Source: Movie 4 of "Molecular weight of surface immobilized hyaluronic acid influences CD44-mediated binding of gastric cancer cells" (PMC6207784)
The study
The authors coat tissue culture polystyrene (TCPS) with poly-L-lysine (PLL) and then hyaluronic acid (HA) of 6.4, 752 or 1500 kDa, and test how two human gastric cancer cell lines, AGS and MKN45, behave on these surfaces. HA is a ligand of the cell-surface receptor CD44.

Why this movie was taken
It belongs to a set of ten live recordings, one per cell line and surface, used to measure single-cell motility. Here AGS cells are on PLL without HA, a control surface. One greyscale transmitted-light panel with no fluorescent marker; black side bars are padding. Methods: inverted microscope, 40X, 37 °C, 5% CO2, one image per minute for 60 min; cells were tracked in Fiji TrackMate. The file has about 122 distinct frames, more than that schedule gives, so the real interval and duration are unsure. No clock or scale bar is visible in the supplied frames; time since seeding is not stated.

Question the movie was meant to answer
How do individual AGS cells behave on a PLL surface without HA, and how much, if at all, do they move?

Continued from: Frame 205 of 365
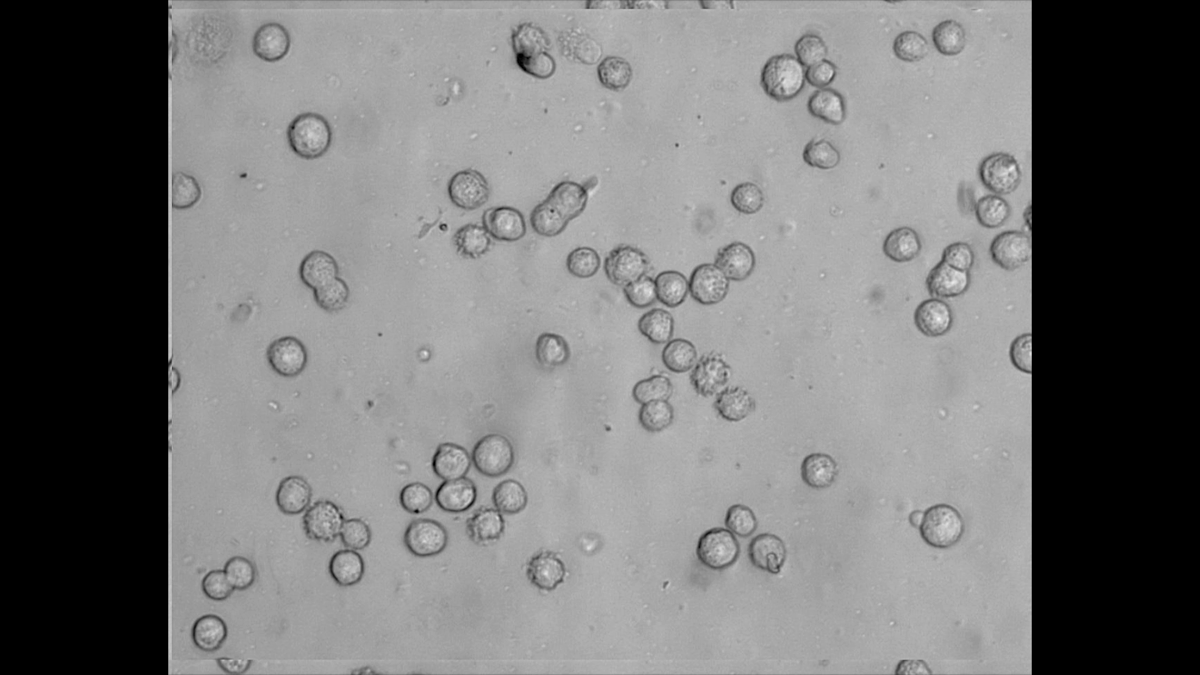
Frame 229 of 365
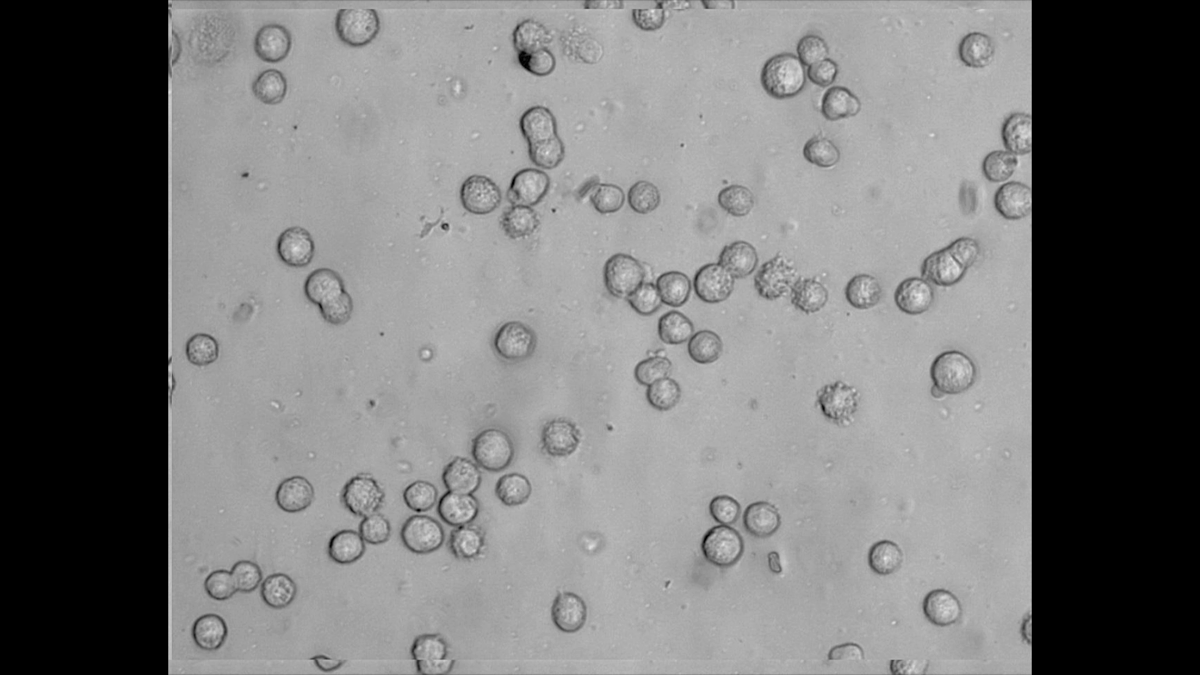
Capture by held AGS cells turns out to be often temporary, so my earlier account of clusters as traps was too strong. The knobbly pair I described as touching the outer smooth cell comes away and drifts on together to the far end of the central row, so its internal bond outlasts that contact. Another knobbly single passes close along the edge of the lower-left cluster at a steady pace of about one cell diameter per recorded image, without being caught. Yet the knobbly and smooth cells that joined that cluster earlier remain, and the cell with fine hairs still holds its place. Probably only some contacts gather enough adhesive bonds to resist flow.

Two apparent protrusions, on a doublet and a lower single, stay behind as the cells leave, so they are probably debris. By contrast, a budded cell carries its bud several diameters, suggesting a bleb or attached fragment.

One knobbly cell in the central row becomes smooth almost in place, favouring cortical remodelling, though rotation remains possible. Still no cell visibly spreads or crawls.

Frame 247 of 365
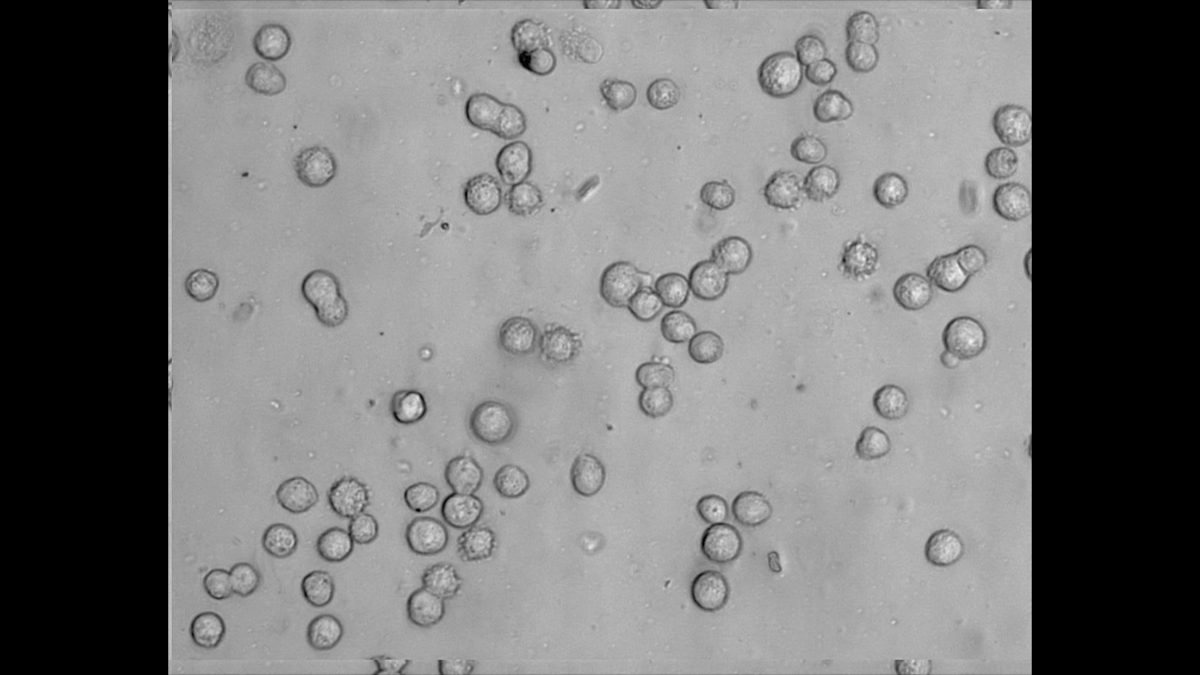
Adhesion of AGS cells to the PLL and to each other stays reversible, and single contacts keep failing under the shared drift. The knobbly pair leaves the far end of the central row still joined, while the row's five remaining cells barely shift. At lower left, a single touching a held doublet slips away and the doublet stays.

One smooth single gives clear evidence of stop-and-go movement. It covers nearly two cell diameters in one recorded interval, moves under a third of a diameter in the next while it sits at a pale surface particle, then travels on by nearly two diameters without it. Other drifters keep moving meanwhile, so the pause is a brief snag, although here the particle, not PLL, may be the brake. Another single, touching no other cell, hardly moves while two nearby singles travel over two diameters, so direct tethering to PLL is likely.

A bright, dark-rimmed cell and a doublet appear without a visible approach, probably by sinking. One travelling knobbly partner becomes smoother as its pair turns, so rolling could explain the change. No cell spreads or shows traction.

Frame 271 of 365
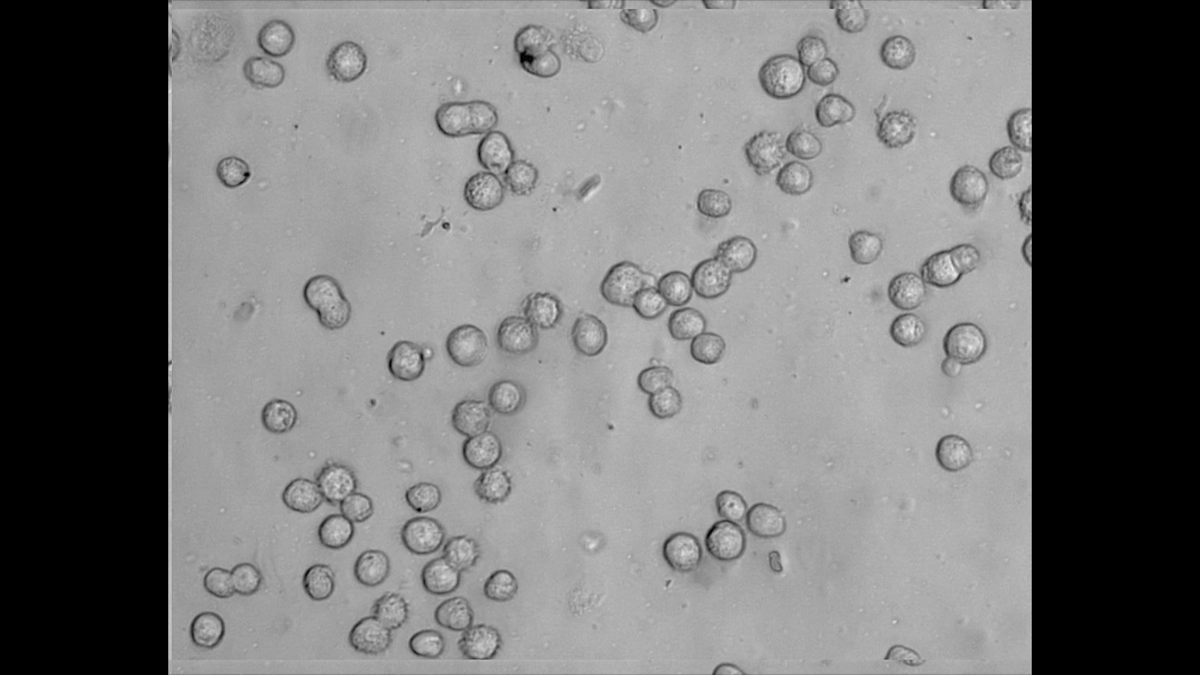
The shared drift is now breaking up a held group of AGS cells as well as single contacts. At lower left, a doublet and its knobbly neighbour pull away from two cells that stay put, leaving as a chain of three. Another doublet drifts up against one of the cells left behind, so the cluster persists while its members change.

Held cells also serve as pivots. At lower right, three neighbours turn the same way around a nearly fixed cell, the lowest from beneath it to its side. Its contact to that cell probably slides or rolls without failing, and one firmly tethered cell could hold the group. At the right, one of two drifting singles stops against a held cell while the other passes.

The bright, dark-rimmed cell loses its brightness and comes to resemble its neighbours, supporting my guess that it had sunk from suspension. It then drifts like the rest, so landing doesn't secure it. No cell spreads or visibly crawls.

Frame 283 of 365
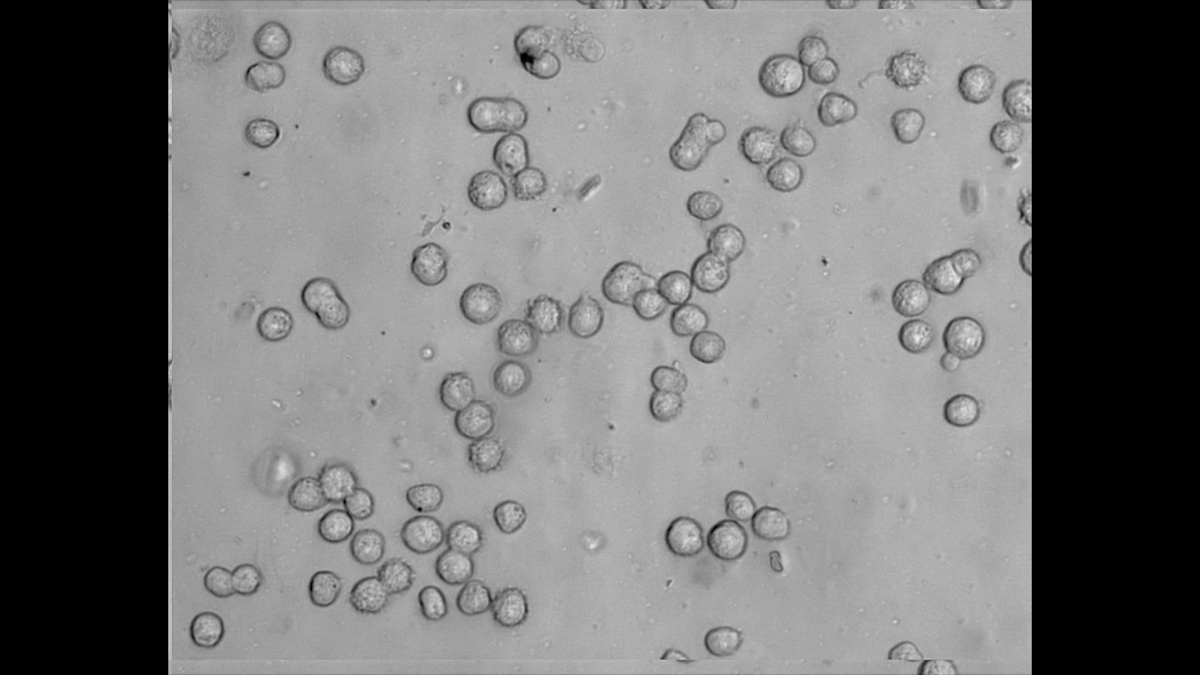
The AGS cells remain loosely held under the shared drift, so attachments fail or pivot without the cells crawling. Left of the central row, a single slips off a pale particle that looked like its bud. Near the upper left, another leaves behind a dark spot that had seemed part of it. Both particles stay on the surface, so neither belonged to a cell. The first single moves off by more than a diameter per recorded image, so the particle may have snagged it; the second crosses its spot at an unchanged pace, so there debris was not the brake. Cell-cell bonds vary too: a chain of three travels nearly a cell diameter intact while a single at its end separates, and the outer member of the central row swings upward around its neighbour.

Several rough cells become smoother, including two that barely move, which favours cortical remodelling, though rotation in place remains possible. Others stay rough, so focus alone is unlikely to explain it.

A budded doublet appears without a visible approach, and a blurred bright body lies over the lower-left cluster, probably a cell still sinking. No cell spreads.

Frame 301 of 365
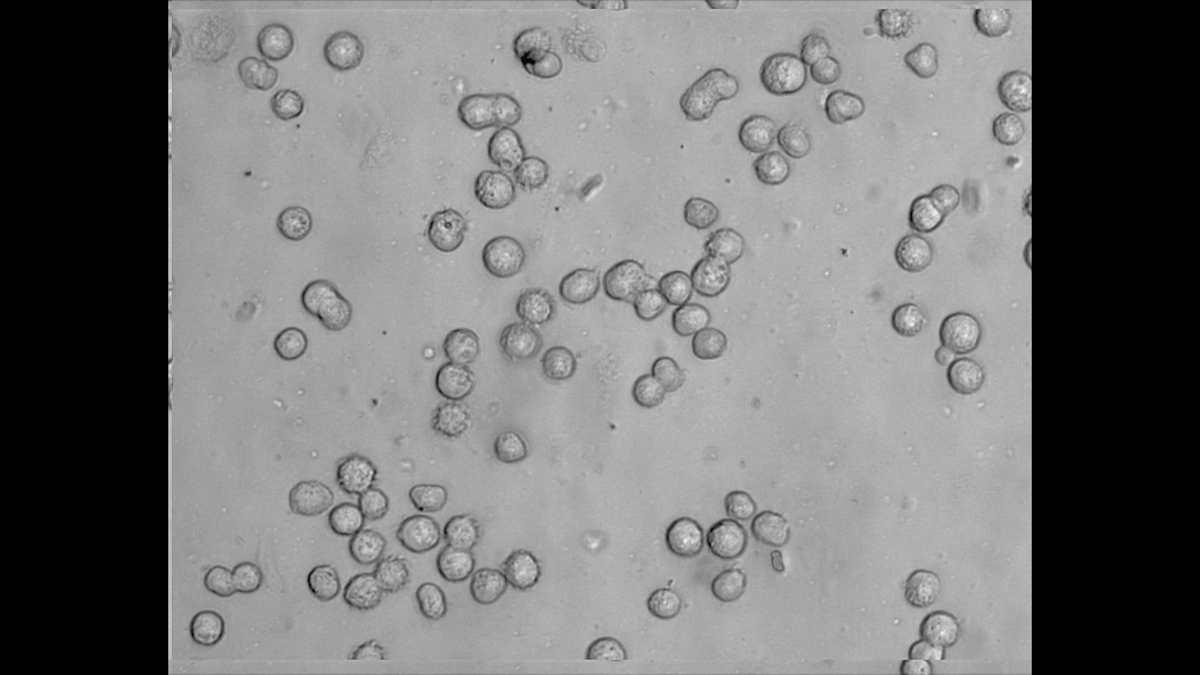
The shared drift keeps moving the AGS cells, but one cell of the lower-left cluster may now be gripping the surface itself. Its knobbly neighbour pulls away, yet it stays, becomes broader and oval, and briefly shows a tapered tip on its upstream side. That could be a membrane tether under load, passive stretching or tentative spreading; the tip disappears and no stable lamella follows. The blurred body above this cluster vanishes without adding a cell there, so I can't say it landed; it may be the single that appears farther downstream.

Contact still stops some cells: at the right, a drifting single halts against a held cell. The chain of three swings upright as it travels, still closely spaced. A pale, ghost-like patch drifts nearly three cell diameters the same way, again showing that movement needn't mean crawling. Another single moves onto existing debris, whose strands now mimic protrusions.

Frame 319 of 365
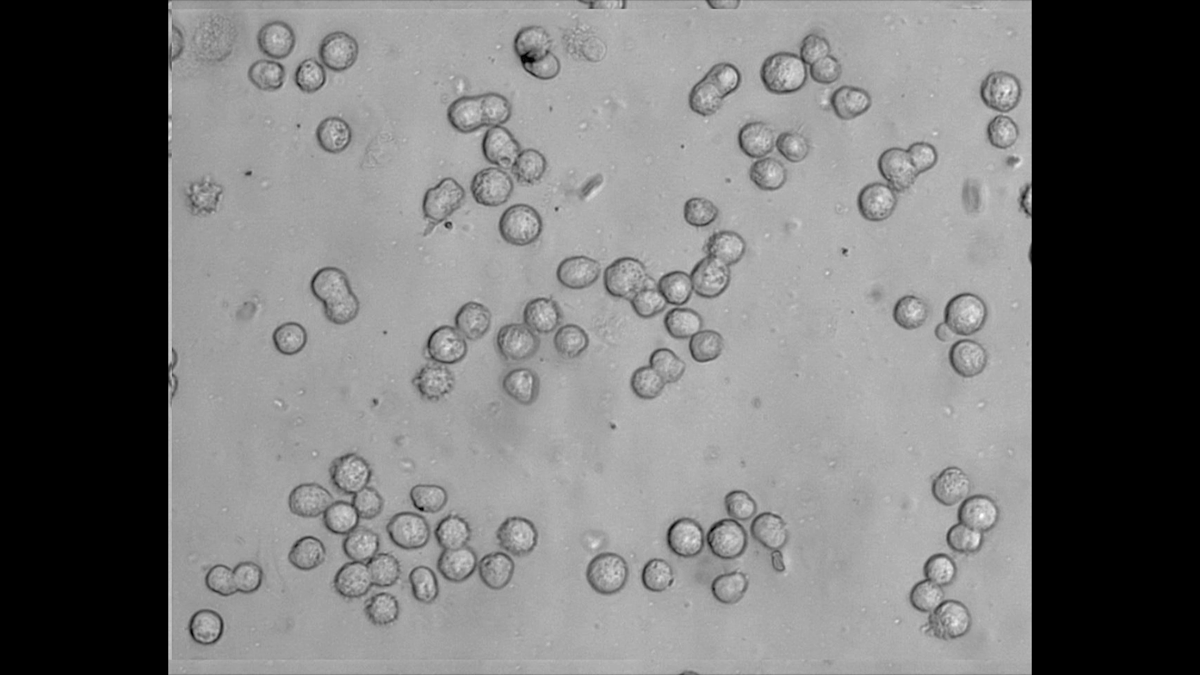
One AGS cell now changes shape after being caught on debris. The single that had moved onto debris slides about one diameter off the dark particle, turns from round to lobed, then elongates and almost stops, its upstream end meeting a thin strand. That strand lies just where it lay before the cell came, so it is probably surface debris snagging the cell and not a membrane tether drawn out behind it. Flow pressing on a held cell, or active contraction and blebbing of its cortex, could explain the lobes. The stretch runs along its path and no lamella forms, so I wouldn't call it crawling.

The broad oval cell at lower left holds its place but spreads no further, which weakens my suggestion of tentative spreading.

Elsewhere transport dominates. At right a touching pair travels about three cell diameters intact, while the trio above swings upward and the other way, so local flow or tethering differs. A central cell stays fixed as its neighbour pivots around it. A knobbly cell at lower left loses its contact. A star-shaped cell, perhaps shrunken or stressed, drifts in.

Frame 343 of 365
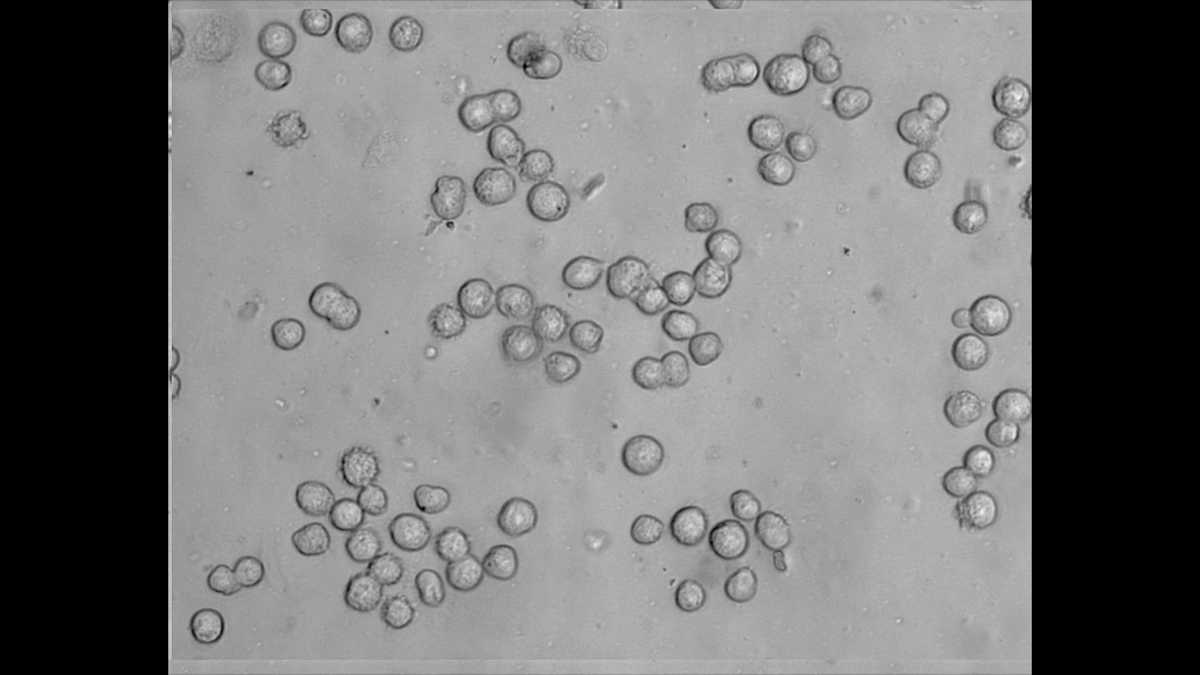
The AGS cells remain weakly and reversibly held while flow keeps sorting them. At lower right, two touching pairs and a recently arrived single with a fringe of fine hairs travel about three cell diameters at almost constant spacing. These hairs travel with the cell, so they belong to it or are stuck to it. The rough single at the head of this file falls behind, probably tethered more often. A large single outruns its smaller neighbour, which lies beside held cells.

Held cells still intercept others. Left of centre, the chain of three that had left the lower-left cluster swings over, still joined, until its leading cell lies against a held group. Near the upper-right quartet, a doublet swings lengthwise against the large cell and stays.

The lobed cell snagged on debris hardly moves, and its lower end still meets the strand, which keeps its place. Its lobes change while it stays there, so its cortex is probably being remodelled, though turning in place could contribute. The star-shaped cell drifts several diameters and looks rounder, by rolling or remodelling. No cell spreads, polarises or visibly crawls.

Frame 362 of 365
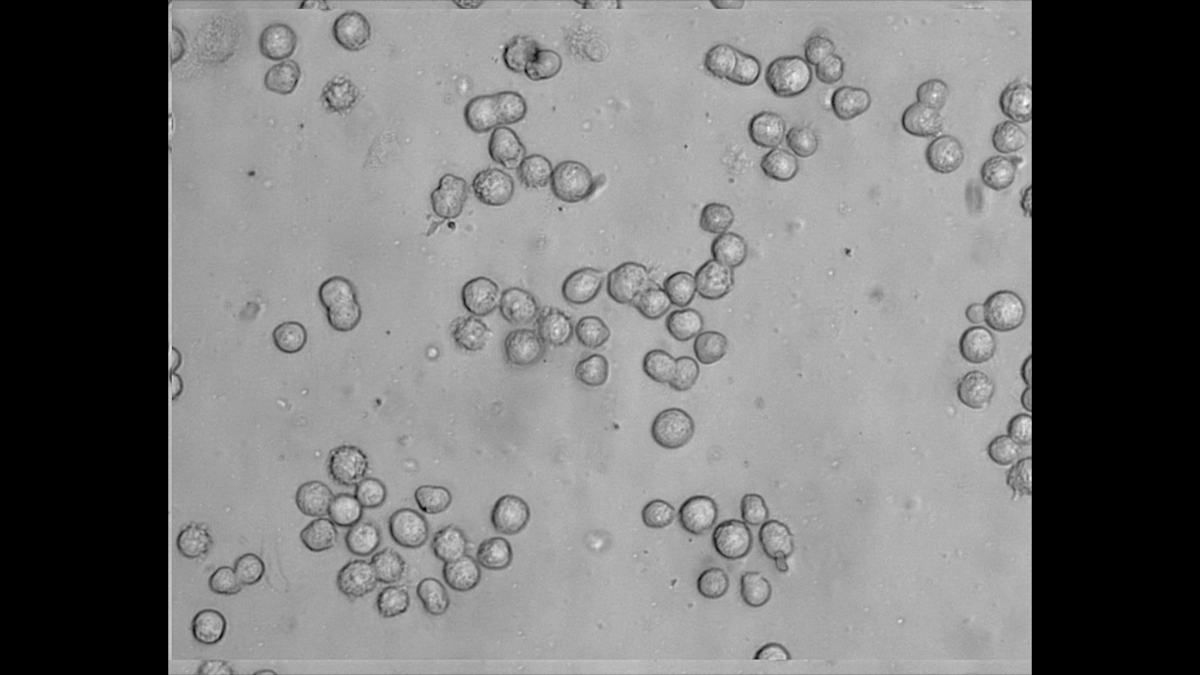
By the end of the film the AGS cells are still round and only patchily held on PLL, and the shared drift accounts for nearly all their displacement. At the right, the pair and its hair-bearing companion travel on at steady spacing, while the rough single ahead of them moves less than half as far, again suggesting direct tethering. A large isolated single below the central group drifts about one diameter without changing shape.

Obstacles alter these paths. A single left of centre moves up against a rod-shaped particle and stops there, while one at the right slides clear of a streak that stays put, so debris can both arrest cells and mimic protrusions. Left of centre, a knobbly cell swings beneath its nearly fixed neighbour at constant distance, partly against the drift, more like a pivoting contact or eddy than crawling.

More cells enter from the edges, with no division seen. PLL alone gives weak capture without visible spreading or polarity here, so tracked displacement mostly measures transport, though slow crawling can't be excluded.

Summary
AGS cells on PLL act as a weakly held, constantly exchanging population. Passive transport delivers them, and intermittent contacts with the coating, debris or neighbours stop some of them. The file holds 61 distinct images, each repeated about six times, which matches the stated one image per minute for an hour; about six file frames would then be one minute.

At frame 1 about a dozen round cells are visible. By frame 55 loose singles drift along nearly parallel paths past held neighbours, and by frame 139 several dozen cells are present. They enter from the edges and probably also sink from suspension; I saw no division.

Between frames 103 and 205, held cells intercept drifters and clusters grow, beginning with a doublet that docks on the long-held central single. From frame 229 many contacts prove temporary: cells pivot, detach and are replaced, as when a three-cell chain leaves the lower-left cluster by frame 271. The upper-right trio and lower-left pair nevertheless persist to frame 362.

PLL's positive charge probably supplies the weak surface hold, with an unidentified cell-cell adhesion adding to it. A few cells become oval, lobed or bean-shaped, but none forms a stable lamella or polarises.

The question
Largely answered. On PLL without HA, AGS cells stay mostly round, either held, pivoting or drifting, and I saw no convincing crawling. Loose cells move in a shared direction, commonly about a cell diameter and at most about three between successive images. Firmly held cells do the opposite: measured against debris fixed to the surface, the central single and the members followed in the upper-right trio end less than half a diameter from where they began. The whole field, debris included, also creeps about one diameter over the film, partly along the drift. The shared direction, tumbling doublets and pale ghost-like bodies moving the same way (frames 139 to 151 and 283 to 301) point to passive transport. Tracks not corrected for both effects would overstate motility.

AGS cells do migrate in other work (PMC8467433), so the absence of crawling here probably reflects recent landing or this surface. Crawling of less than about half a diameter per hour in held cells cannot be excluded, and the missing scale bar prevents speeds in micrometres. In the companion film on 6.4 kDa HA most landed cells keep their positions, but cell density and flow are not matched, so the two films cannot isolate HA's effect.

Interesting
1. Some cell-cell bonds outlast the hold on PLL: doublets and a chain of four travel intact (frames 157 to 193), and a chain of three stays joined from about frame 259 to the end, while other contacts fail. I am fairly confident of the behaviour, not its cause. Controlled flow with calcium removal or adhesion-blocking antibodies could distinguish adhesion from shared transport; membrane and midbody labels would reveal unfinished divisions.

2. The held pair at left begins as two distinct circles and looks more closely joined by frames 205 to 283, its overall length falling by about a fifth while its waist widens. This could mean an expanding contact, though tilt or overlap could mimic it; confidence is low. Confocal imaging with membrane and F-actin labels would measure the contact area.

3. Knobbly and smooth surfaces interchange, sometimes in nearly stationary cells (frames 229 and 283). Cortical remodelling is plausible, with moderate confidence; rotation is the main alternative, and roughness did not predict capture. Three-dimensional membrane and actin imaging, myosin inhibition and a viability dye would separate remodelling, rotation and stress.

